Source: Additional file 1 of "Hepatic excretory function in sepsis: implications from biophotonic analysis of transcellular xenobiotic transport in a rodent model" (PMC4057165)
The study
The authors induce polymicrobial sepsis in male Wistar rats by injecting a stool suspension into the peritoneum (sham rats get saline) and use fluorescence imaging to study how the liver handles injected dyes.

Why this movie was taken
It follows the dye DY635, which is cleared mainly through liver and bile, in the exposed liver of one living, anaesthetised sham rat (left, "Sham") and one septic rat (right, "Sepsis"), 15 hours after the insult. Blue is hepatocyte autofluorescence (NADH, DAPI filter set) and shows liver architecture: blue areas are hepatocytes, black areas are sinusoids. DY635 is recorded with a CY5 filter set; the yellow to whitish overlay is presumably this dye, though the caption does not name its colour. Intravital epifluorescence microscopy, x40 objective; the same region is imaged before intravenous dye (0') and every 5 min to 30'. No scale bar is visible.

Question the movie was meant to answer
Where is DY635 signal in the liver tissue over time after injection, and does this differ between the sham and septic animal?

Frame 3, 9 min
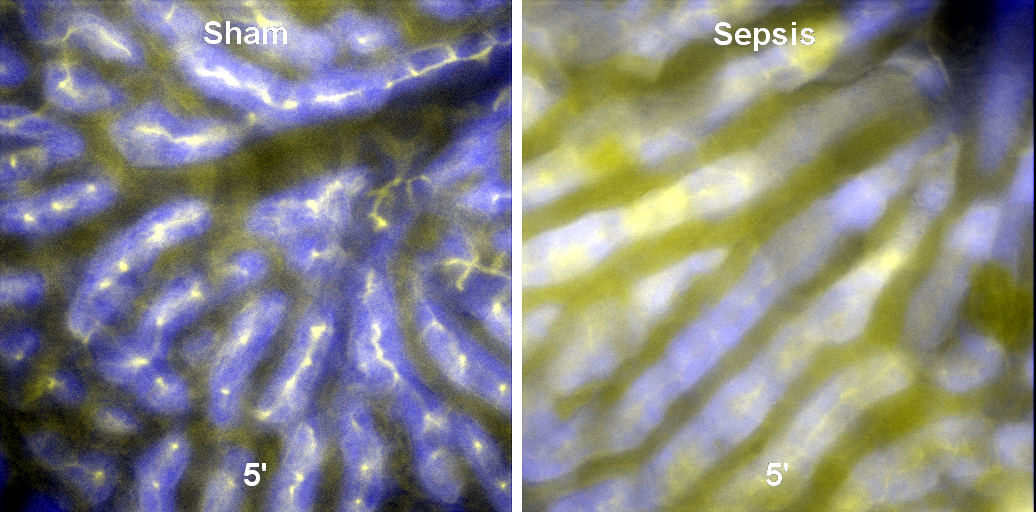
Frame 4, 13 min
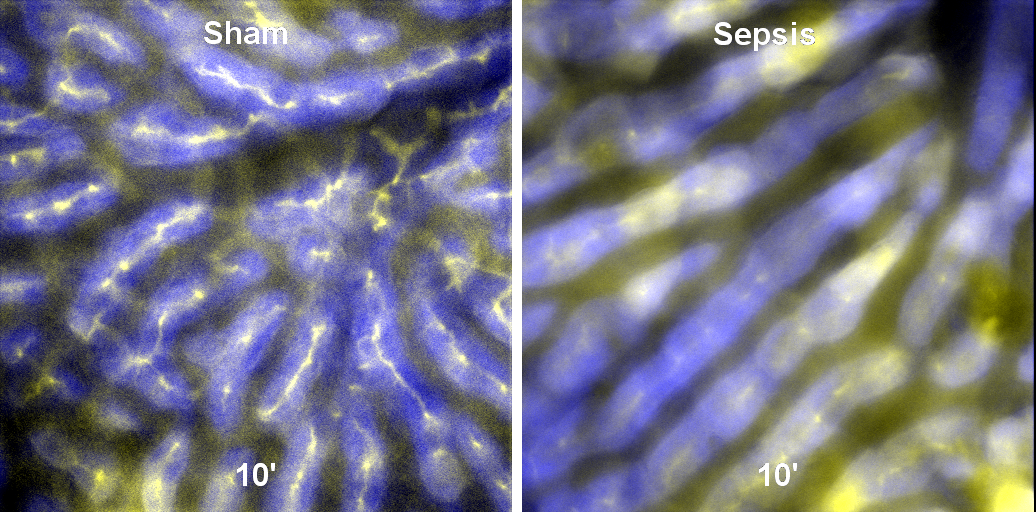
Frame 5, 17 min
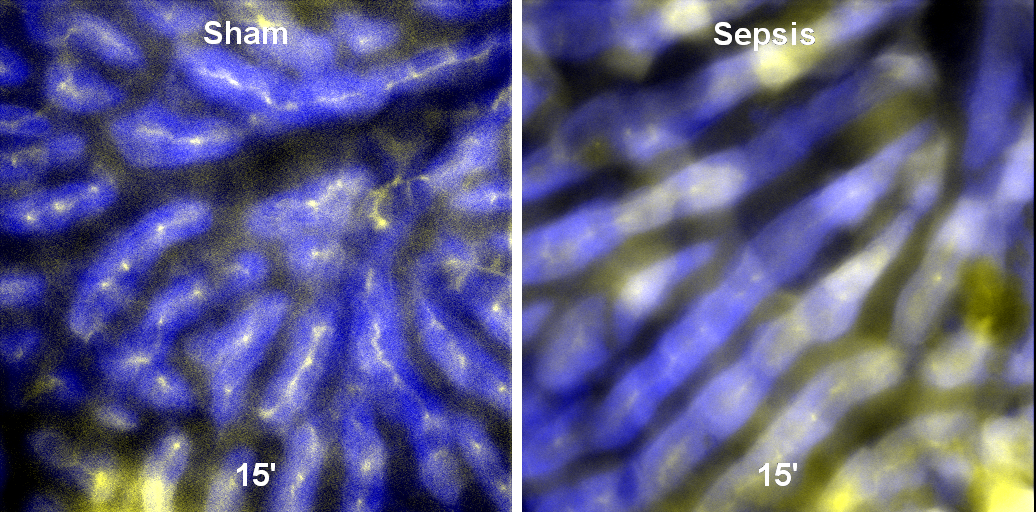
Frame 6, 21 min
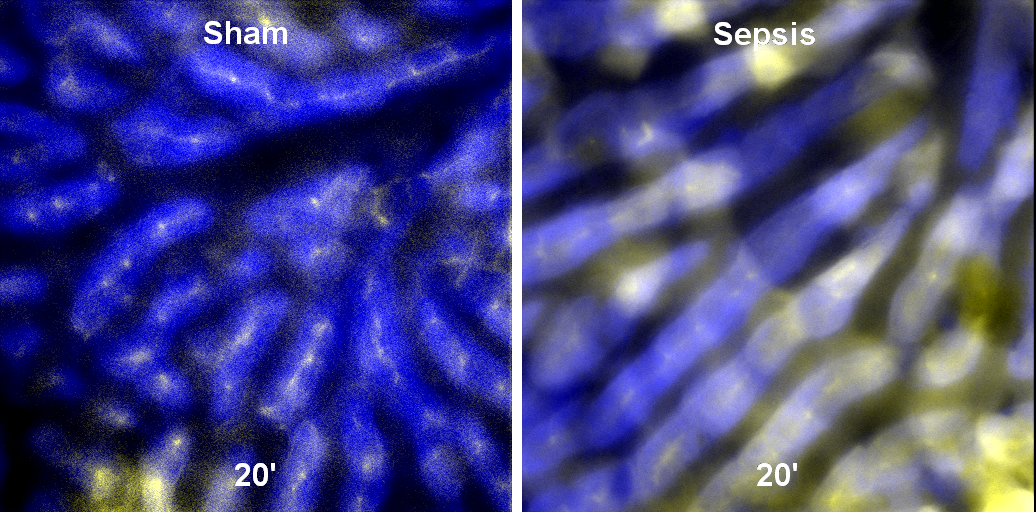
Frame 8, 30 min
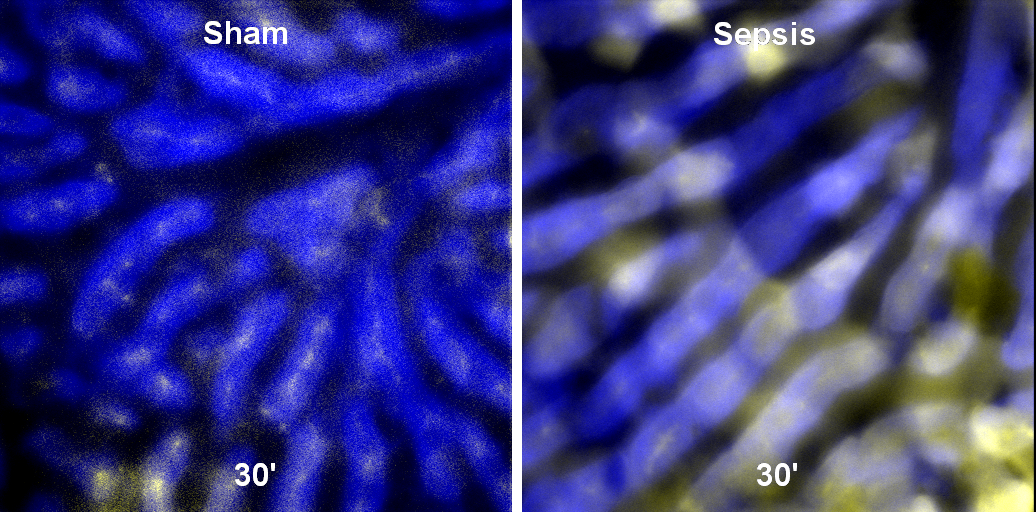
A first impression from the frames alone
Septic hepatocytes form a stable mosaic of dye-retaining and dye-poor cells. Frames: adjacent cell-sized segments of one plate differ strongly in DY635, and largely the same cells stay bright from 10' to 30' as nearby sinusoids darken. The bright upper-border cell sits where NADH was present at 0', and earlier notes found it still gaining dye until 25'. Knowledge: uptake carriers and canalicular pumps vary with zone and can be withdrawn during inflammation, and gap junctions can couple hepatocytes to small solutes. Inference: excretory failure may be cell by cell rather than uniform, and the dye does not equalise between neighbours, through reduced coupling, binding or poor junctional permeability. Retained NADH argues against that cell being simply dead at the start, but does not exclude later injury.

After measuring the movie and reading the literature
Patchy dye retention in a septic rat liver
In one septic rat liver, patches about the size of one or a few cells kept different amounts of an injected dye for 20 minutes, but out-of-focus light, a link to tissue brightness before dye, and similar patchiness in the single control mean this does not show that single liver cells fail independently.

The decisive test cannot be run here: optical sections at fixed scaling in several animals. A weaker test, counting diverging neighbours in sham, did not support a sepsis-specific mosaic. Among touching plate patches, 12-13 of 95-103 septic pairs were alike at 5 minutes and at least 1.5-fold apart at 30; so were 12-17 of 71-73 sham pairs. Sham values at 30 minutes are dim and partly clipped. At matched brightness (septic 30 minutes, sham 15), the count is 12-13 against 0-1, so sepsis may still be patchier. With one animal each, this stays open.

Hepatocytes take DY635 from blood and pass it into bile. The paper shows this exit slows in sepsis, on average. The question was whether the slowing differs from cell to cell.

What is seen is a stable pattern. After drift correction, septic patches keep their rank: correlation with the 30-minute image is 0.84 at 10 minutes and at least 0.95 from 15 minutes. It survives subtraction of local sinusoid light (0.80-0.85 from 10 to 30 minutes), though sham does nearly as well (0.72-0.73). The clearest single boundary goes from 177 against 163 at 5 minutes to 127 against 74 at 30, stays put in the tissue, and matches an NADH step before dye. Only 3-4 of 96 septic patches gain dye signal through 25 minutes.

Several results weaken a cell-by-cell reading. The same boundary continues across the adjacent sinusoid with a step of similar size at 15 and 25 minutes. Of 28-35 strong neighbour steps, 22-25 have a same-sign step in nearby sinusoid light, and in 26/28, 28/33 and 31/35 the brighter side already had more NADH signal before dye. Out-of-focus cells, thickness or focus may therefore set much of the contrast. A smooth regional trend explains 40-50% of septic variation, and noise shows that displays are not matched between animals.

A dark, sharp-edged block suggested bleaching by the field stop. Its edge bends round a bright cell and follows a plate margin, so I rate this near 8%.

The paper does not discuss variation between cells, though Figure 4B shows isolated persistent hot spots. The nearest work, from the same group, reports perivenous retention of ICG and bilirubin in this model. What remains new is only the finer grain, and it is unproven.

Verdict: stable patchiness in one septic field is shown. Unequal excretion by neighbouring cells is possible. Its link to sepsis, transporter loss, binding and gap-junction coupling are untested.

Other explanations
1. Optical overlap, cell thickness or focus, about 30%. For: lumen steps agree in sign in 22-25 of 28-35 strong septic pairs; NADH before dye has the same sign in 26/28 to 31/35; lumen/plate correlation about 0.7 after plasma dye is reported undetectable. Against: pairs alike at 5' diverge later; lumen-subtracted ranks persist.
2. Field-stop photobleaching from imaging neighbouring regions (16 per animal, mercury lamp), about 8%. For: sharp-edged dark block crossing plates and a sinusoid and deepening with time. Against: the edge bulges about 20 px round a bright plate end, follows a plate margin, a bright cell inside it keeps dye (191 to 130), and the NADH step precedes dye.
3. Purely zonal or perfusion-driven clearance, about 7% alone, very likely a contributor. For: smooth trend 40-50%; pericentral retention and more non-perfused sinusoids in sepsis. Against: sharp steps within a plate.
4. Binding in injured or leaky cells, about 5%, mainly for the 3-4 of 96 gaining tiles. Against: upper-border NADH flat at 153-155. No integrity marker.

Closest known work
Nearest: PMC3496669 (opened by passages): same group, rat faecal peritonitis at 15 h; ICG and bilirubin accumulate around central veins, canalicular transport machinery impaired, cites inflammation-induced Mrp2 loss as most pronounced in pericentral hepatocytes. Same: spatially uneven excretory failure in this model. Differs: zonal, ICG at 300 min, no neighbour-to-neighbour pattern in the passages read. Left as new: only the finer, cell-sized grain, unproven and not shown to be absent in sham.
PMC4057165 (opened, source): same movie and mean retention; no cell-level claim.
PMC8495460 (opened): septic mice, intravital Mrp2 substrate (CDFDA) retained; no mosaic in the passages read.
PMC7403153 (opened by word search): reduced Mrp2 surface availability; heterogeneity only in cell-line topology and in microvilli along canaliculi.
PMC5316407 (opened by word search): normal mouse zonation of a mitochondrial dye.
PMC9323134 (opened by word search): no matching passage.
Ten title/abstract searches of open papers found no single-hepatocyte mosaic of dye retention in sepsis.

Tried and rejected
Drift: registered; the pattern moves with the tissue. Saturation: no measured tile median above 250 in the tilings of a check. Stage-fixed illumination: rejected, edge stays in tissue coordinates. Straight field-stop edge: does not hold along the whole block. Brightness explained by NADH alone: overall rho only about 0.4-0.5, but sign agreement in strong pairs is high, so NADH, thickness or focus is kept as a rival, not rejected. Direct sham-septic intensity comparison: rejected because noise shows unequal scaling. Raw CV and ratio counts at 30' (sham CV 0.62, septic 0.43; sham pairs 12-17 of 71-73) are affected by noise and black clipping, but they are reported because they go against sepsis-specificity. First tile script failed, replaced by a check.

